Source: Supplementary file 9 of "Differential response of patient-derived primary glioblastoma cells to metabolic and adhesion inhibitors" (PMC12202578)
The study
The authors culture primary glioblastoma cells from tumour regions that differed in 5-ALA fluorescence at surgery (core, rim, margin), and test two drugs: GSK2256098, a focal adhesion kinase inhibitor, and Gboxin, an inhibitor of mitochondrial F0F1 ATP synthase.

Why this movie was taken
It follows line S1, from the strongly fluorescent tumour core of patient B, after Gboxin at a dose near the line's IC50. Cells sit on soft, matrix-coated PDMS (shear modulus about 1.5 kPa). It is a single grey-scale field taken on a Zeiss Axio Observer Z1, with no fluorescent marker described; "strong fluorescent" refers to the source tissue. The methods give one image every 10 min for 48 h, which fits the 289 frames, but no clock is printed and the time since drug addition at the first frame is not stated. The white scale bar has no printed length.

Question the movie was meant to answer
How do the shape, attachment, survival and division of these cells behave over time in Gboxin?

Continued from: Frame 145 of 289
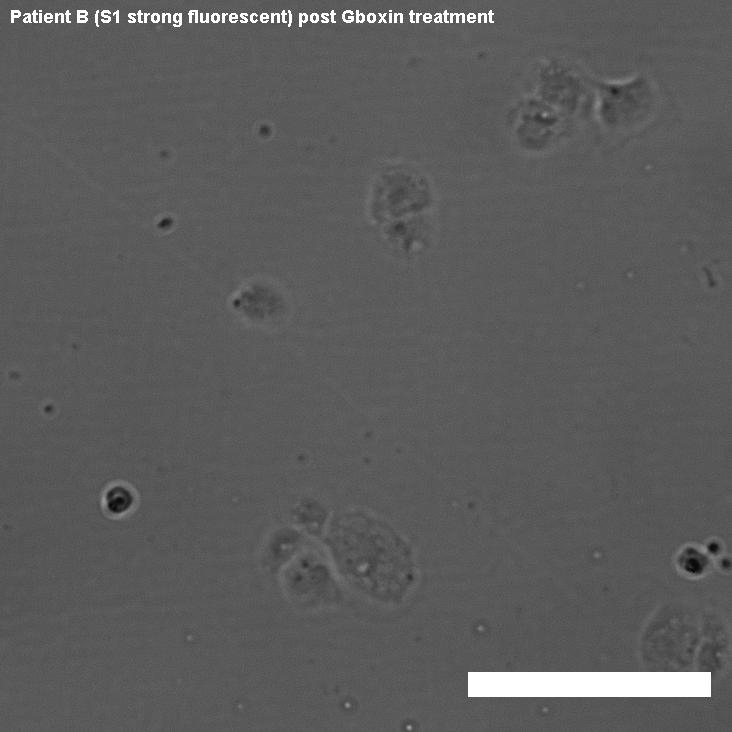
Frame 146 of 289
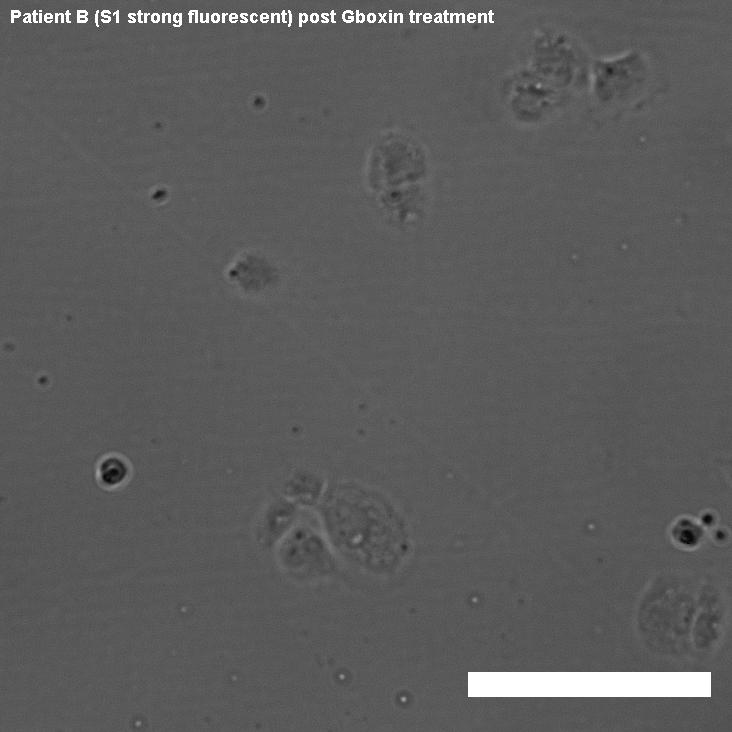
These cells keep their attachments and contacts through another 10 minutes in Gboxin, with only local reshaping. The inert round cells and debris shift with everything else, so the field-wide displacement is again stage drift.

The outer cell of the upper cluster keeps a taut upper edge, but the edge is now straighter and the dark body slightly more compact and angular. Its inner corner no longer appears as drawn out toward the pair, which weakens my suggestion that it was gripping there. It has probably let a corner slip, so that the edge shortens and flattens under actomyosin tension, though a focus change sharpens all the cells and could contribute.

In the lower group, all four cells stay together around a clearer pale wedge, probably a small junctional gap or thin cell margins, visible mainly through better focus. The central pair also remains joined.

Drift now brings both border cells into view: a broad one and a narrower, oval partner. Their apparent inequality gives no support to a recent symmetric division, but cannot exclude it. No cell divides, detaches or fragments.

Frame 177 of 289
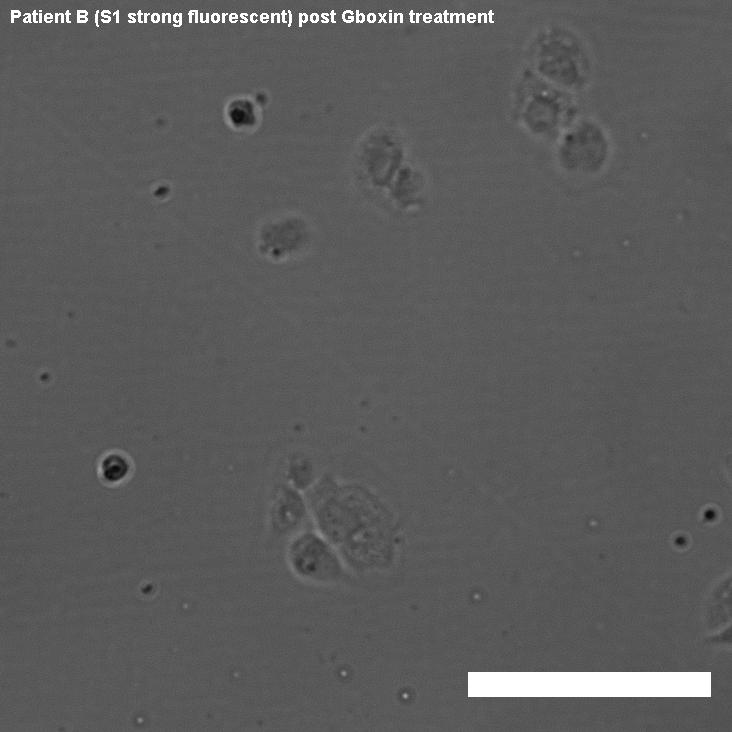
These cells still crawl, turn and keep contacts over about five hours in Gboxin, so the surviving attached cells still have usable energy. The outer cell of the upper cluster loses its taut concave edge within the first hour, moves around the pair and ends rounded against the lower partner, remaking a three-cell chain. It probably released its stretched anchor points and re-formed a front in a new direction.

The central pair stays joined while its boundary rotates and a notch deepens between the bodies, consistent with each contracting around a maintained contact. The granule-bearing cell moves toward them. In the lower group, the pale wedge closes into a long straight boundary as the large cell's outline turns irregular. The border cells migrate out together, since debris barely shifts.

The dark round cell near the border works loose from its small companions, then crosses most of the field within about 30 minutes, pausing beside the central pair before it lodges next to debris. Movement that fast and passive means it is carried by fluid, with no working attachment to the gel. It is probably dead or dying, though its history is unseen. No attached cell visibly divides or fragments.

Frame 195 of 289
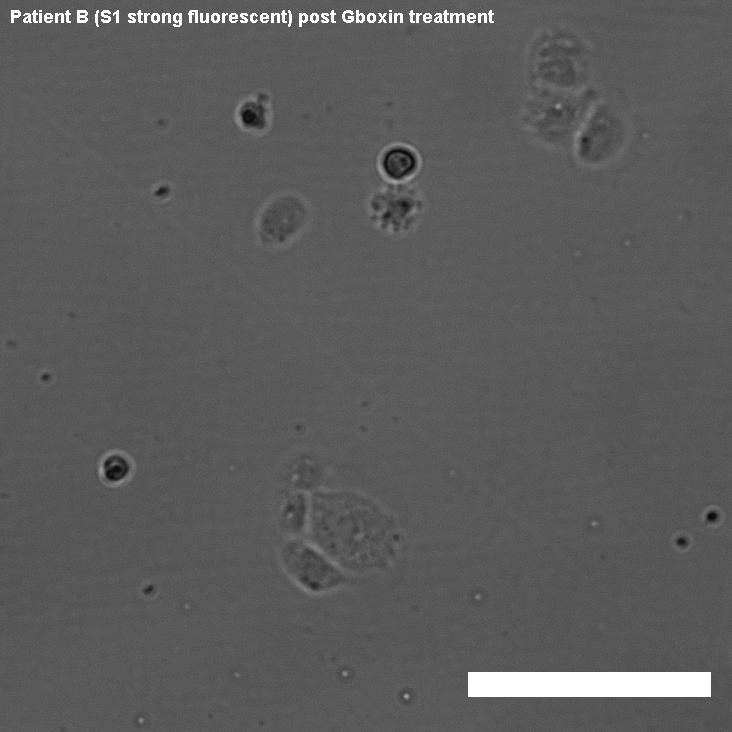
The central pair starts to fail, the first abrupt change in cells seen attached earlier. Within a single 10-minute step the larger partner pulls in its whole spread body and becomes a tall, irregular, refractile cell, with a point still directed at its neighbour. It loses this angle over about two hours and stays round without cleaving. Mitotic rounding is possible, but in the study's film of this line before treatment rounded cells cleaved 40 to 70 minutes after rounding, whereas this one has been round for nearly three hours. A stalled mitosis, loss of grip or early death all fit.

The smaller partner stays flat beside it for roughly two hours, then within 20 minutes becomes a ring of dark granules and bleb-like lobes, and keeps blebbing for the remaining half hour. Blebs form where cortical contraction pushes membrane off the cortex. Caspase-cleaved ROCK1 drives this in apoptosis (PMC8087448), but a living, stressed or poorly gripping cell can also bleb, and the movie does not report caspases. Gboxin-induced energy stress is a plausible cause, but unproven.

Failure is not general: the granule-bearing cell becomes a smooth oval, the upper chain's lower cell elongates along a straight boundary, and the lower group stays joined. A dark round body appears and vanishes, probably carried by fluid.

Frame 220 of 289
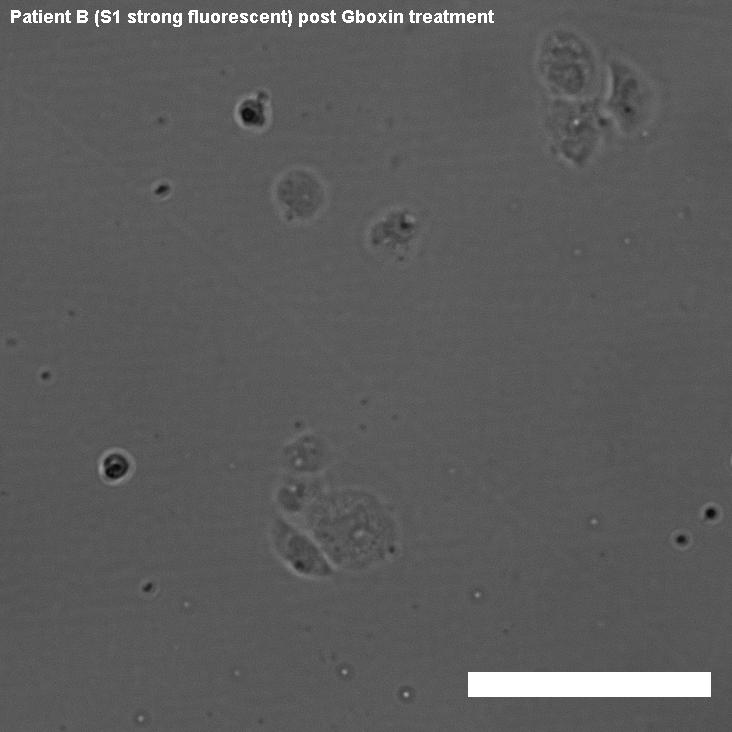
The failing central pair comes apart in two ways. The tall, refractile partner first shifts off its neighbour after about an hour. About half an hour later a two-lobed body of this kind lies well away from that spot, and 10 minutes after that it is leaving at the field's edge. The cell probably lost its remaining grip and was carried off by fluid, after some 4.3 hours round without cleaving on the gel. That is several times longer than untreated cells of this line stay round before cleaving, so stalled mitosis or dying are both plausible. The two lobes could be tumbling, deformation or a late, floating cleavage.

The blebbing partner stays attached. Its blebbing subsides within about 20 minutes and it compacts, stretches with lobes at its ends, then blebs again from about 90 minutes for a little over an hour, and settles into a smaller, smoother oval with a vacuole-like inclusion. Two bouts with a calm phase between, and no scattered bodies, argue against one terminal breakdown. Repeated actomyosin contraction would need some ATP, so this cell may be injured but alive, although a subsiding corpse could look similar.

The other cells stay active. In the upper cluster, one cell slides along its partners, shifting its bright boundary to the upper cell, as the lower one tapers. The granule-bearing cell crawls and rounds, while the lower group remains joined. Response to Gboxin, if causal, is uneven.

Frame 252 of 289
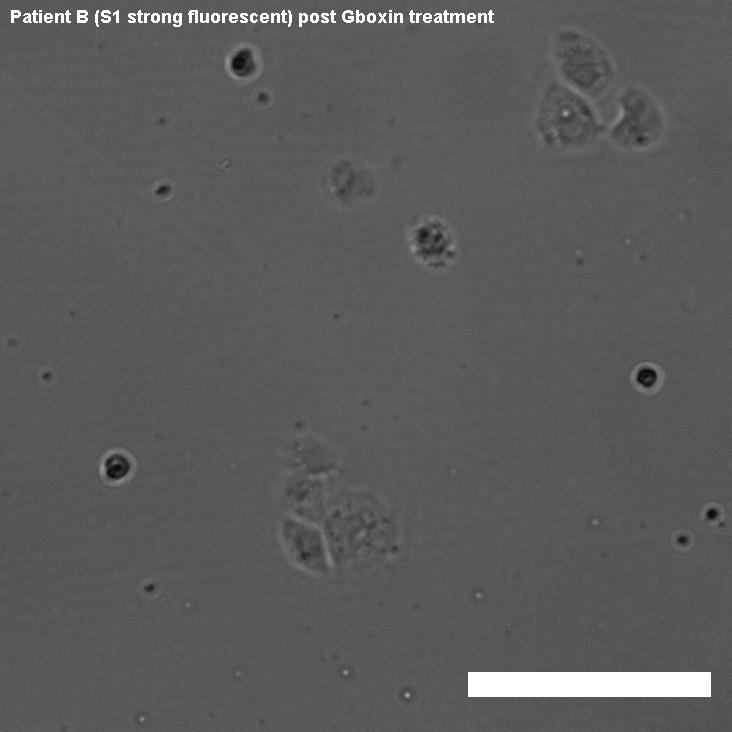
The blebbing cell left from the central pair proves to be cycling rather than simply breaking down. It blebs for about an hour early in the interval, lies smoother and flatter for some three and a half hours, then blebs again while shifting across the gel. This weakens my alternative of a subsiding corpse: repeated cortical contraction and relaxation probably needs ATP, though delayed death remains possible. The granule-bearing cell briefly does the same midway and flattens within about 50 minutes, so blebbing is neither unique to one cell nor immediately lethal. Weak grip or sublethal stress could both cause it; Gboxin's role is unproven.

In the upper cluster, one cell parts from its partners around mid-interval and gains a taut, concave inner edge. The lower cell later loses its tail and extends a point toward it. The lower group rotates its boundaries but stays joined.

Another dark round body enters and settles, and a further one rests against the upper cluster for a single frame and is gone; both are probably carried by fluid, and neither belongs to the attached cells. No cell clearly divides.

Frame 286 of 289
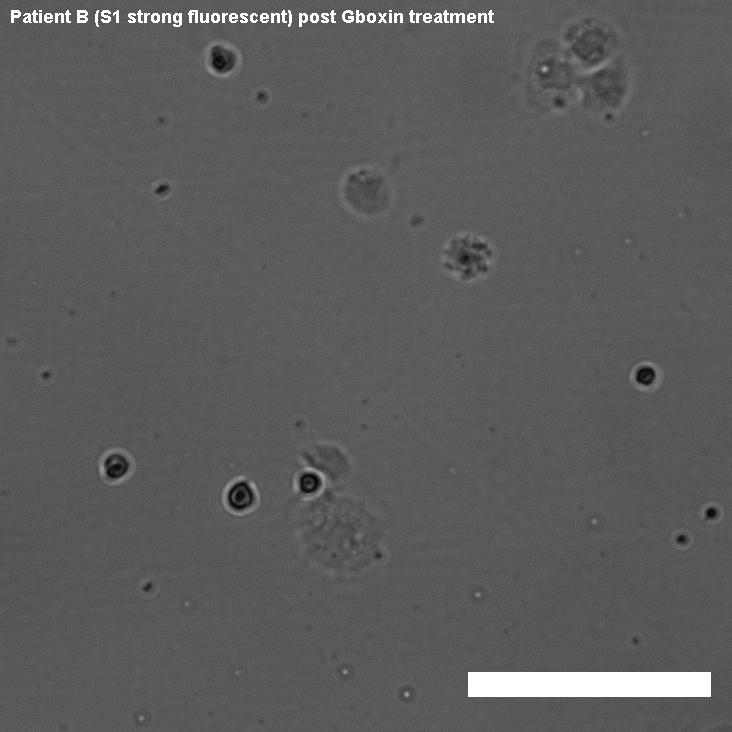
Two cells of the lower group now fail one after the other, the clearest loss of attached cells so far. The slender cell bordering the large one pulls into a dark, sharp-tailed triangle about three hours in, blebs vigorously for the next 50 minutes, then smooths into a refractile teardrop and a sphere that jumps clear of the cluster within one 10-minute step. The small cell next to it thickens about an hour after the first began, and rounds into a smaller sphere within about 50 minutes, still wedged in place. Blebbing and trailing points both fit cortical contraction outpacing a failing matrix grip. The two were already separate cells, so this is not division. Unlike the blebbing survivor of the central pair, the first cell did not respread, so blebbing here ran on into detachment. Death is likely but unproven, as is Gboxin's role. Both spheres resemble the inert round bodies, supporting those as detached cells.

Their neighbours survive so far: the large cell stays flat, and the once-compact cell at the far end of the group stretches into points, then relaxes. The blebbing cell flattens and reblebs twice, at roughly three-hour spacing, so it probably still has ATP. In the upper cluster, the separated cell rejoins its partners.

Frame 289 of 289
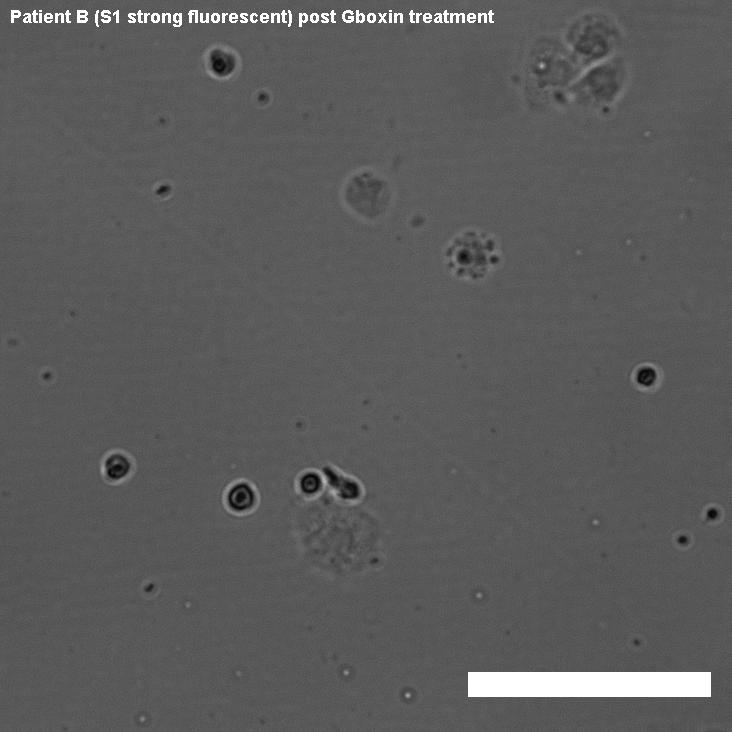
A third cell of the lower group, the once-compact one at its far end, now fails within 30 minutes. Its thin, spread body first thickens into a crescent, then contracts into a dark, refractile strap with a trailing point, and finally shortens into a two-lobed body against the small sphere. The two lobes lie within one shrinking cell, so this is collapse rather than cytokinesis. Cortical contraction with failing matrix grip again fits. Its speed suggests adhesions releasing together, perhaps with apoptosis, but the movie ends before its fate shows. Three neighbours have now failed in turn, which could reflect lost mutual support or shared stress; Gboxin's role remains unproven.

The large cell stays flat. The upper trio keeps its contacts and regains a long, bright boundary. The reblebbing cell's lobes become more discrete around a dark core, which could be another cycle or apoptosis. No attached cell clearly divided during the movie, whereas three did in the shorter film of this line before treatment.

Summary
Glioblastoma cells grip matrix through integrin adhesions and move by ATP-dependent actin protrusion and actomyosin contraction. Gboxin targets mitochondrial ATP synthase, so glycolysis, or residual mitochondrial output, probably powered what followed; its analogue S-Gboxin raised glycolysis and slowed migration in other glioblastoma cells (PMC13066480). Within about 2 h of movie time, the polarised cell withdrew its long arms and most cells lost corners and spread. For roughly the next 27 h the attached cells kept crawling, pulling taut edges and making, rotating and releasing contacts, gathering into small clusters. Failure then came cell by cell. At about 29.5 h one central partner rounded within 10 minutes, and at about 32 h the other began to bleb. The rounded one stayed round for about 4.3 h without cleaving on the gel and was probably carried off at about 34 h; the other alternately blebbed, for about an hour at a time, and flattened until the end. Between about 45 and 48 h, three adjoining cells of the lower group contracted in succession, the first after vigorous blebbing; two became small spheres and the third a two-lobed body. The large cell, upper trio and granule-bearing cell remained attached at 48 h.

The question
The movie answers this partly. Shape simplified early (frames 1–14), but attachment, contraction and migration persisted for more than a day (frames 14–177). Attachment then failed unevenly: the central pair in frames 177–220 and three lower-group cells in frames 252–289. I saw no clear division of an attached cell in 48 h. The study's film of the same line before treatment gives a comparison: its cells kept spiky or long-armed shapes for 134 frames, about 22 h, and three rounded, cleaved within 40 to 70 minutes and respread as daughters. Lost arms and absent division therefore fit a Gboxin effect. The long-rounded central cell could have been a stalled mitosis, and the paired cells at the border were never seen dividing. Death is likely for the collapsed cells but unproven without a viability marker. One sparse field per condition, no vehicle control filmed over the same 48 h and unknown drug timing before frame 1 leave the cause unproven.

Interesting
1. One cell blebbed in at least six bouts from about 32 h, roughly 2 to 4.5 h apart, the granule-bearing cell blebbed once and recovered, yet a lower-group cell blebbed and then detached. Blebbing may be reversible stress, or a weak-grip state, that only sometimes ends in death. I am confident of the cycling, unsure of its cause. Image caspase-3/7 and ATP reporters through the cycles, and block myosin with blebbistatin.

2. Three lower-group neighbours failed within about 3 h, while the large, flat cell touching them survived. Lost mutual support, a signal from dying cells or chance could explain this; confidence in any link is low. Test clustering of death times across many fields, and ablate single cells within clusters.

3. Long-armed, angular shapes largely gave way to flat, rounded cells in clusters with straight, remodelled boundaries. Cells may be replacing matrix grip with cell-cell contact. The shape change is clear, adhesion only moderately likely. Stain N-cadherin and paxillin, measure traction, and compare with vehicle-treated cells on the same gel.

4. The rounded central cell outlasted untreated mitotic cells several-fold without cleaving on the gel. Energy shortage might stall mitosis, or the cell may simply have been dying; confidence is low. A chromatin label would decide.

